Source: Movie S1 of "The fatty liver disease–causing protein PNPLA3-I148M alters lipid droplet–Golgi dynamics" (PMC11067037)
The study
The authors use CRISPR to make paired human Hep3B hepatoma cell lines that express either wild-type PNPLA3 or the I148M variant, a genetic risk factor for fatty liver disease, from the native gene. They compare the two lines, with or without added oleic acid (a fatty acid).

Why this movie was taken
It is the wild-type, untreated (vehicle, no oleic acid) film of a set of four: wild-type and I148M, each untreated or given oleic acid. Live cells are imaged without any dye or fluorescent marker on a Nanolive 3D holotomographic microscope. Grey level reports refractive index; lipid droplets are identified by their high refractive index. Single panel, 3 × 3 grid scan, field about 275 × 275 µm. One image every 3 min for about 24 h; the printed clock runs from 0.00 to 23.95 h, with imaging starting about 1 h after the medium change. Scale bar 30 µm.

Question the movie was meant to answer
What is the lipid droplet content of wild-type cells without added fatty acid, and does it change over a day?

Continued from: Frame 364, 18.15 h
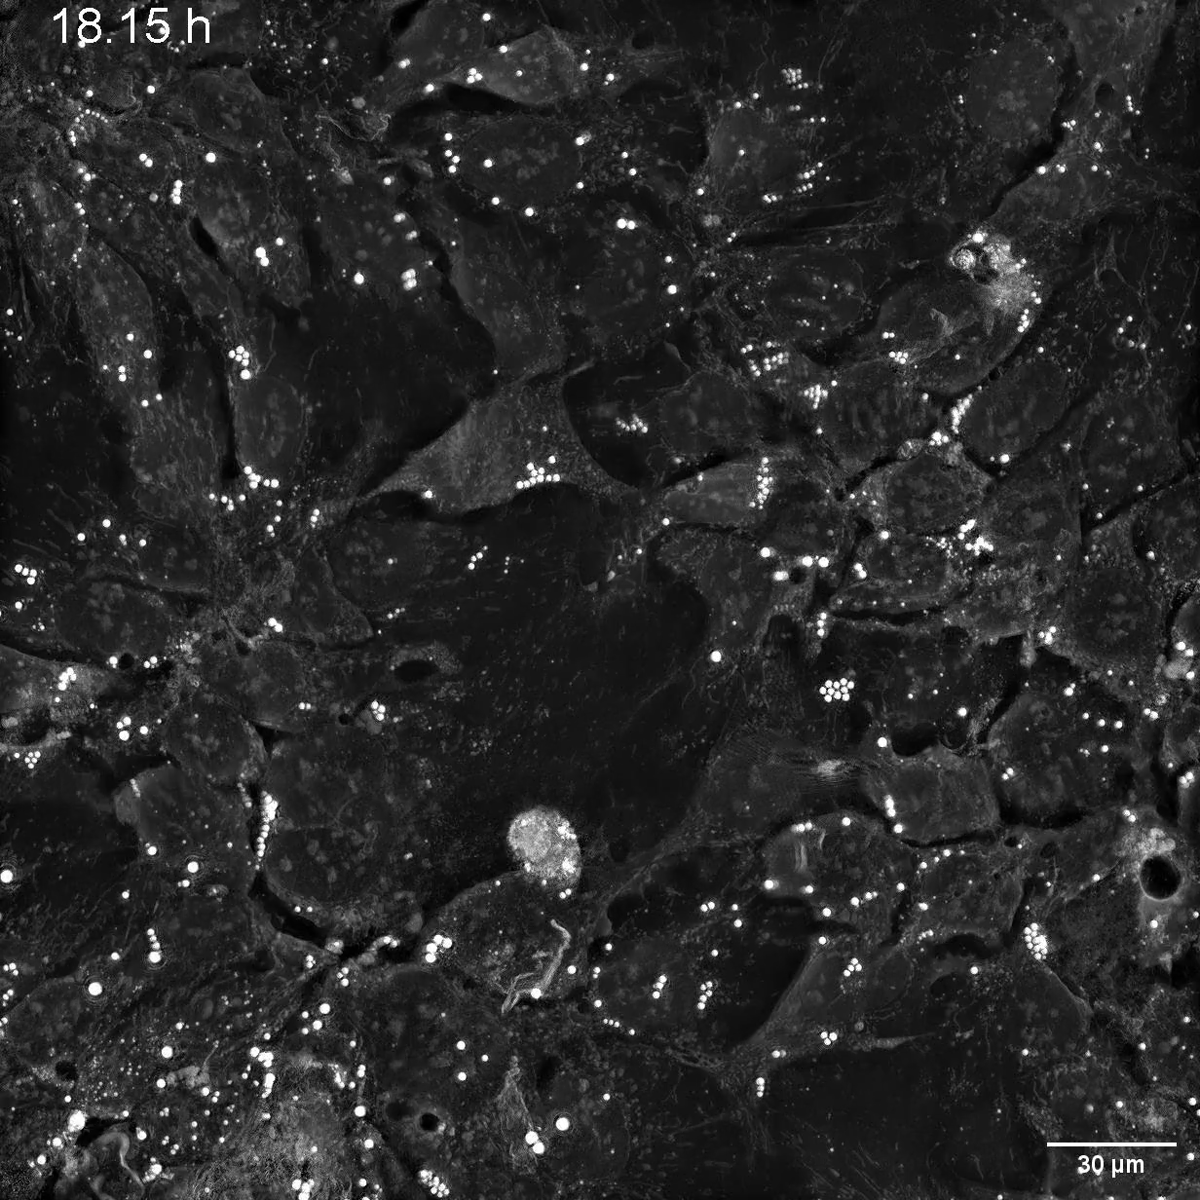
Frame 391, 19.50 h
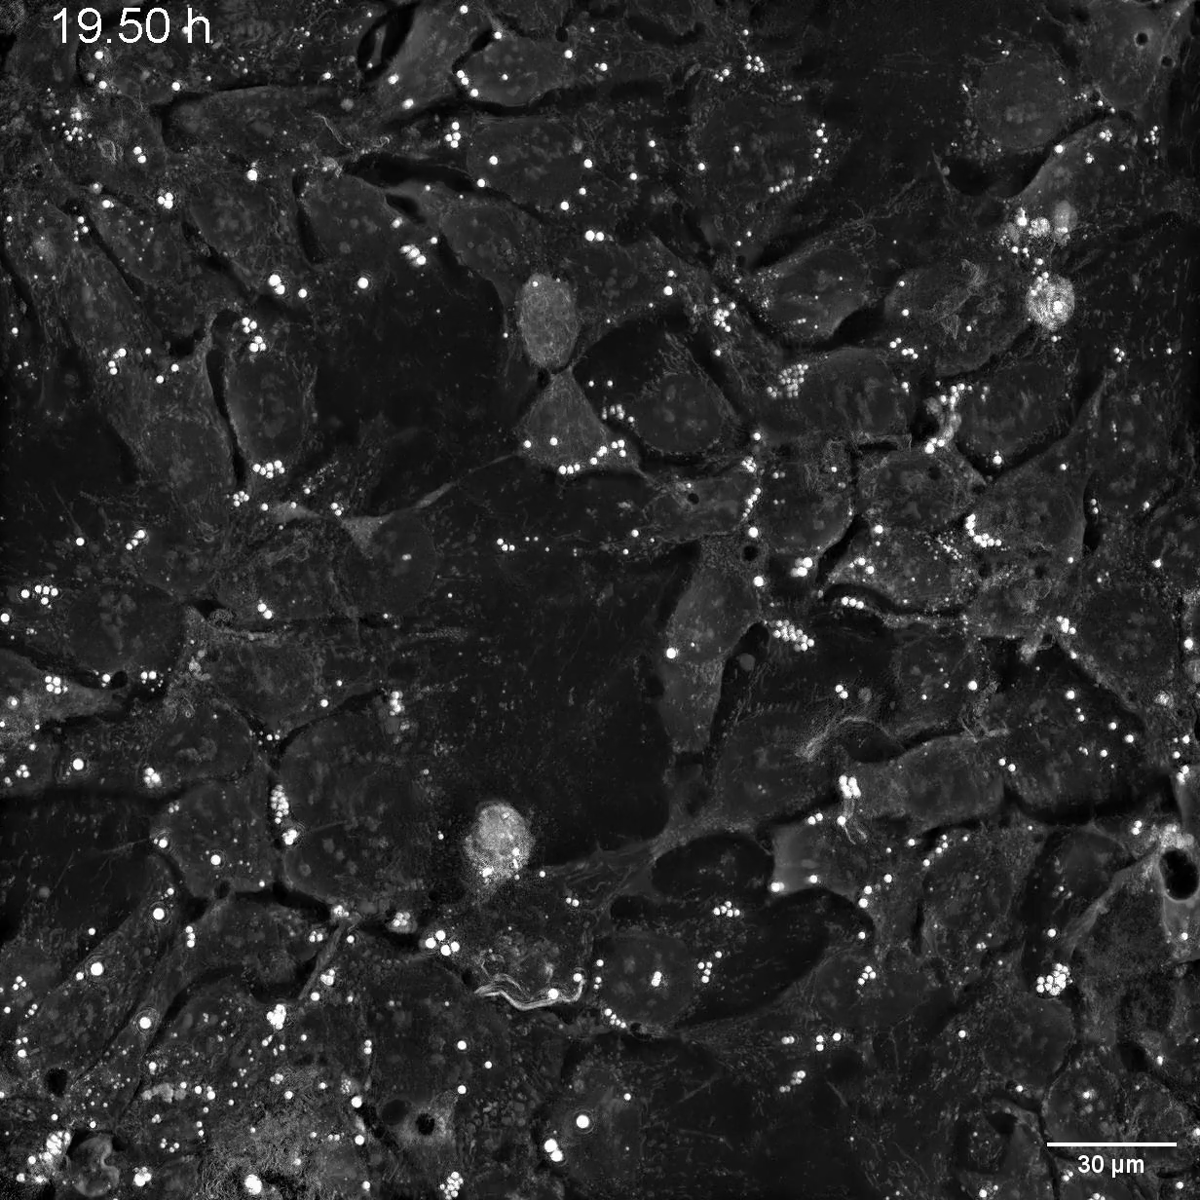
The cell on the gap's upper margin divides, its earlier contraction having been early mitotic rounding. It draws into a dense triangle by 18.40 h, is nearly spherical by 18.80 h while still held by thin retraction fibres, and by 19.05 h has cleaved into two dense daughters joined at a narrow neck. Both are thinning by 19.50 h, the lower one spreading faster, perhaps because it regains the old anchorage first.

Droplets had clumped at the mother's lower side, and essentially all the visible ones, about ten, end up in the lower daughter, lining its basal edge as it widens. This is another strongly lopsided split, like those at lower right and upper left earlier in the day: inheritance probably follows droplet position at cleavage, not a metabolic difference.

Right of the gap, a neighbouring cell narrows between widening clefts, and the dozen-droplet rosette stretches into a column by 19.05 h, then regroups higher up. Droplet sizes look unchanged, so net synthesis or lipolysis remains undetected.

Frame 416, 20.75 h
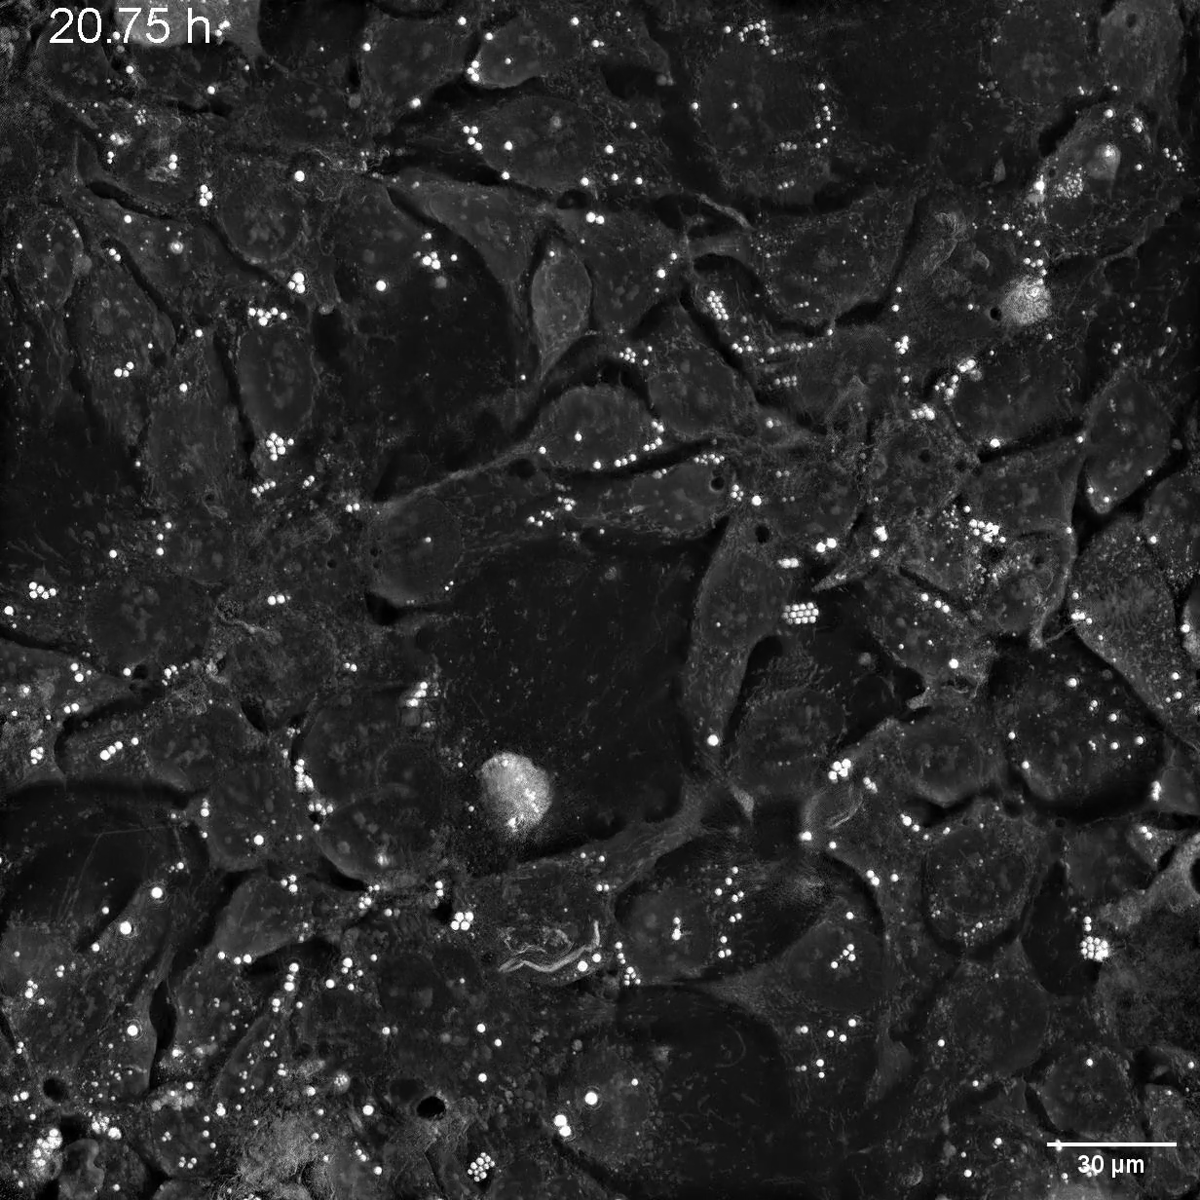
The two newest daughters above the central gap return to interphase shape but keep their unequal fat. The lower one flattens into a dome, its long thin process reaching left along the gap margin, and still lines its basal edge with about ten droplets. Its sister separates and thins into a spindle with a tapered tail by 20.10 h, and at 20.75 h still shows almost no droplets. Without added oleic acid, new droplets do not visibly replace the missing share within about 1.7 h of cleavage, although smaller ones could escape detection.

Near the right margin, a still-flat cell shows a transverse band in place of a nucleus from about 20.45 h, probably metaphase; it has not cleaved by 20.75 h.

Right of the gap, a curved fold sweeps across a cell, arching around its nucleus at 19.90 h, reaching the opposite side by 20.35 h and largely fading by 20.75 h. This resembles a travelling actin-driven dorsal ruffle. Nearby, the droplet group splits into stacks, lines up, then packs into an orderly block, with similar droplet sizes and no clear net synthesis or lipolysis. The dense round cell remains unspread.

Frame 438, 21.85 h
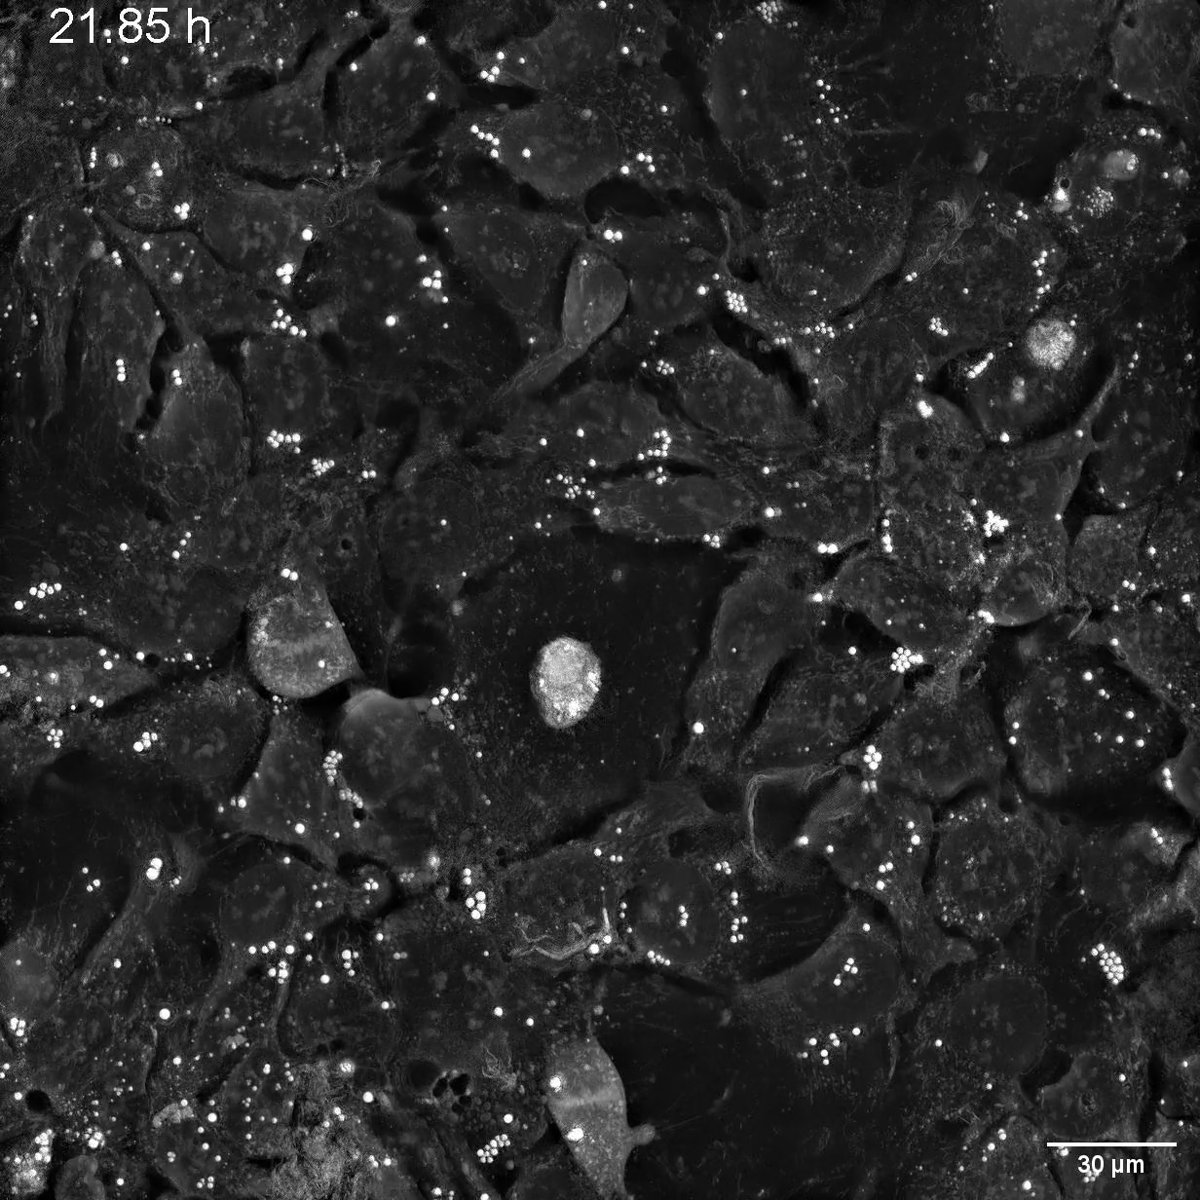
One cell divides and two more reach metaphase, so the culture is still proliferating late in the day. At the right margin, the banded cell's chromosomes have separated into two sets by 21.00 h, and by 21.10 h cytokinesis has left two dense daughters, largely flat by 21.85 h. Left of the central gap, a spread cell pulls in to a dense, pointed body by 21.30 h with a band already across its middle; the band then turns through a large angle by 21.75 h, probably as the spindle rotates. Near the lower edge, a large flat cell draws in its margins, leaving a widening opening, and shows a transverse band from about 21.5 h. Neither has cleaved. In the lower cell, a bright droplet lies on each side of the band, so its fat could be shared more evenly.

The droplet-poor spindle daughter remains nearly empty about 2.8 h after cleavage, while its sister flattens, losing its long process, and its droplets regroup. Right of the gap, the orderly block flattens, then repacks as a rosette. Droplet sizes look similar, without clear net synthesis or lipolysis. The dense round cell drifts into the gap, still unspread.

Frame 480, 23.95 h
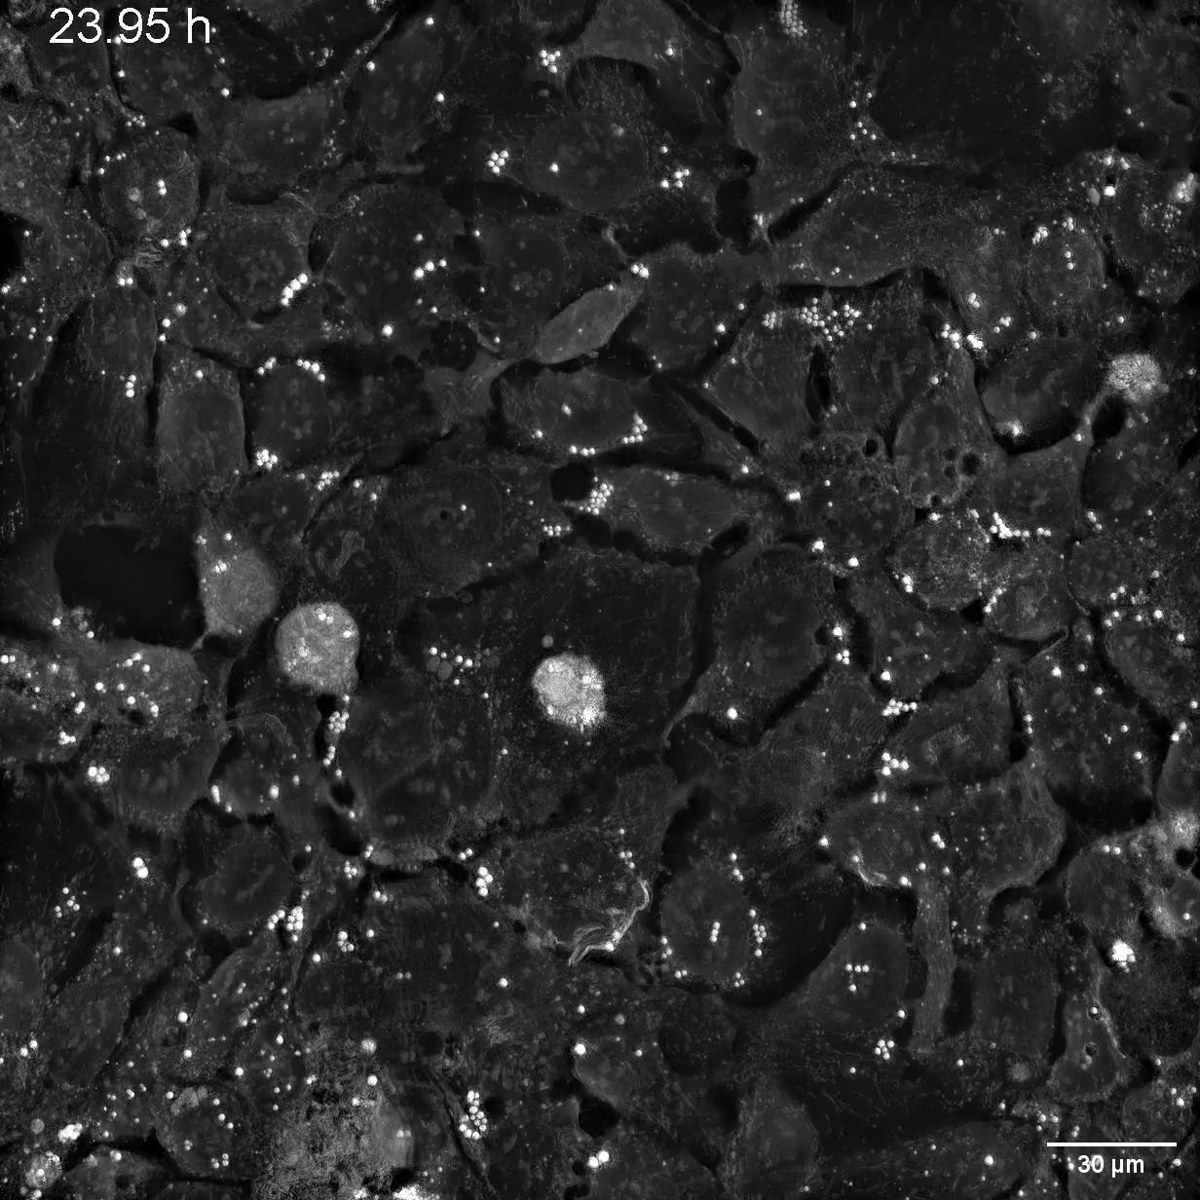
The culture ends the day still dividing, with mitoses of very different lengths. The lower metaphase cell enters anaphase at 22.00 h, has cleaved by 22.15 h, and its daughters are flattening by 22.55 h. An upper-right cell, still flat at 22.20 h, is spherical by 22.90 h, split by 23.20 h and largely flat by 23.95 h, with droplets in both daughters. At the left margin, a flat cell loses its nuclear outline, rounds only partly, separates its chromosomes by 23.50 h and furrows at 23.55 h; a thin bridge joins the daughters by 23.65 h. The cell left of the gap instead stays round and undivided over 2 h after its band appeared; the band is no longer resolved after about 22.4 h, so it may be held by the spindle checkpoint or failing in mitosis.

The flat cell occupying the central gap is now clearly bounded by clefts, and the dense round cell probably lies on top of it.

The spindle daughter is still nearly empty about 4.9 h after cleavage. Droplets across the field look somewhat fewer and dimmer than at mid-film, so fat may be falling slightly over these last hours, although a small focus shift could contribute.

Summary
Hep3B cells store surplus fatty acid as triglyceride in lipid droplets, and their content reflects synthesis balanced against lipolysis, lipophagy and secretion. With native wild-type PNPLA3 and no added oleic acid, these cells begin with a modest, uneven store: most carry a few to a couple of dozen droplets, mostly 1 to 2 µm across. Over 24 h they move, contract, ruffle and re-spread, while droplets repeatedly line up, ring nuclei and pack into rosettes at similar size. These rearrangements probably reflect cell shape and cytoskeletal forces.

The cells also proliferate steadily. Clear divisions finish cleavage near 1.55, 2.8, 3.8, 6.8, 9.1, 13.45, 14.0, 16.45, 19.05, 21.1, 22.15, 23.2 and 23.6 h, and about three more are probable at the field edges. Several cells divide while only partly rounded, and daughters usually re-flatten within about an hour. Division partitions existing fat, sometimes very unequally, as at 2.8, 6.8, 14.0 and 19.05 h. Bare substrate at upper right is covered early, and by 23.95 h the cells form a fuller monolayer, still with scattered small clusters. A few dense round cells never spread, and at least one cell remains rounded in a long mitosis.

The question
Wild-type cells without added fatty acid hold a low-to-moderate, patchy droplet store that does not accumulate over the day. Total droplet area in the field, by one fixed threshold, rises from about 1,680 µm² to about 2,000 µm² near 14.7 h (1.2-fold), then falls to about 1,580 µm² at 23.95 h, slightly below the start. Individual bright droplets keep a median diameter near 1.4 µm. By the same measure, wild-type cells given oleic acid in the companion film rise about fourfold, so a gain of that kind would have been seen here. Untreated I148M cells start higher and rise by about a third, but single fields cannot establish a genotype effect.

Because the field ends with clearly more nuclei than it began with (roughly half as many again, by a rough count), fat per cell probably falls, which fits dilution by division, though net lipolysis could add to it. Droplets also dim after about 20 h, which may mean loss of fat or a small focus shift, so the late decline is less certain than the lack of gain. Cells enter and leave, the field drifts, clusters hide single droplets, and steady content could conceal balanced turnover. Droplets per tracked cell, in replicate fields, would be needed.

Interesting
1. Sister cells can inherit very different fat loads. After the 19.05 h division, one daughter received about ten visible droplets and the other almost none, and the latter was still nearly empty 4.9 h later; at 6.8 h all six or so large droplets went to one side. Other divisions, such as those at 9.1 and 23.2 h, were more even. Division could therefore generate part of the cell-to-cell variation. I am confident of these splits, less so of how often they occur. Tracking many labelled sister pairs would test it.

2. Droplets pack into orderly rosettes and disperse within an hour without visibly fusing. This could reflect reversible tethering, or crowding by organelles and cell shape. The packing is clear; its cause is a guess. Depolymerising microtubules or actin, and imaging perilipins and droplet contacts, would separate these.

3. One cell stayed rounded from about 21.3 h to the end, more than 2 h after a probable metaphase band appeared, and that band was no longer resolved after about 22.4 h. Two other cells went from a visible band to cleavage in about 40 minutes. Checkpoint delay from chromosome misalignment is plausible, as is light stress. I am fairly sure that it was mitotic, because the band visibly rotated. A histone reporter, a checkpoint (MPS1) inhibitor and reduced illumination would test this.

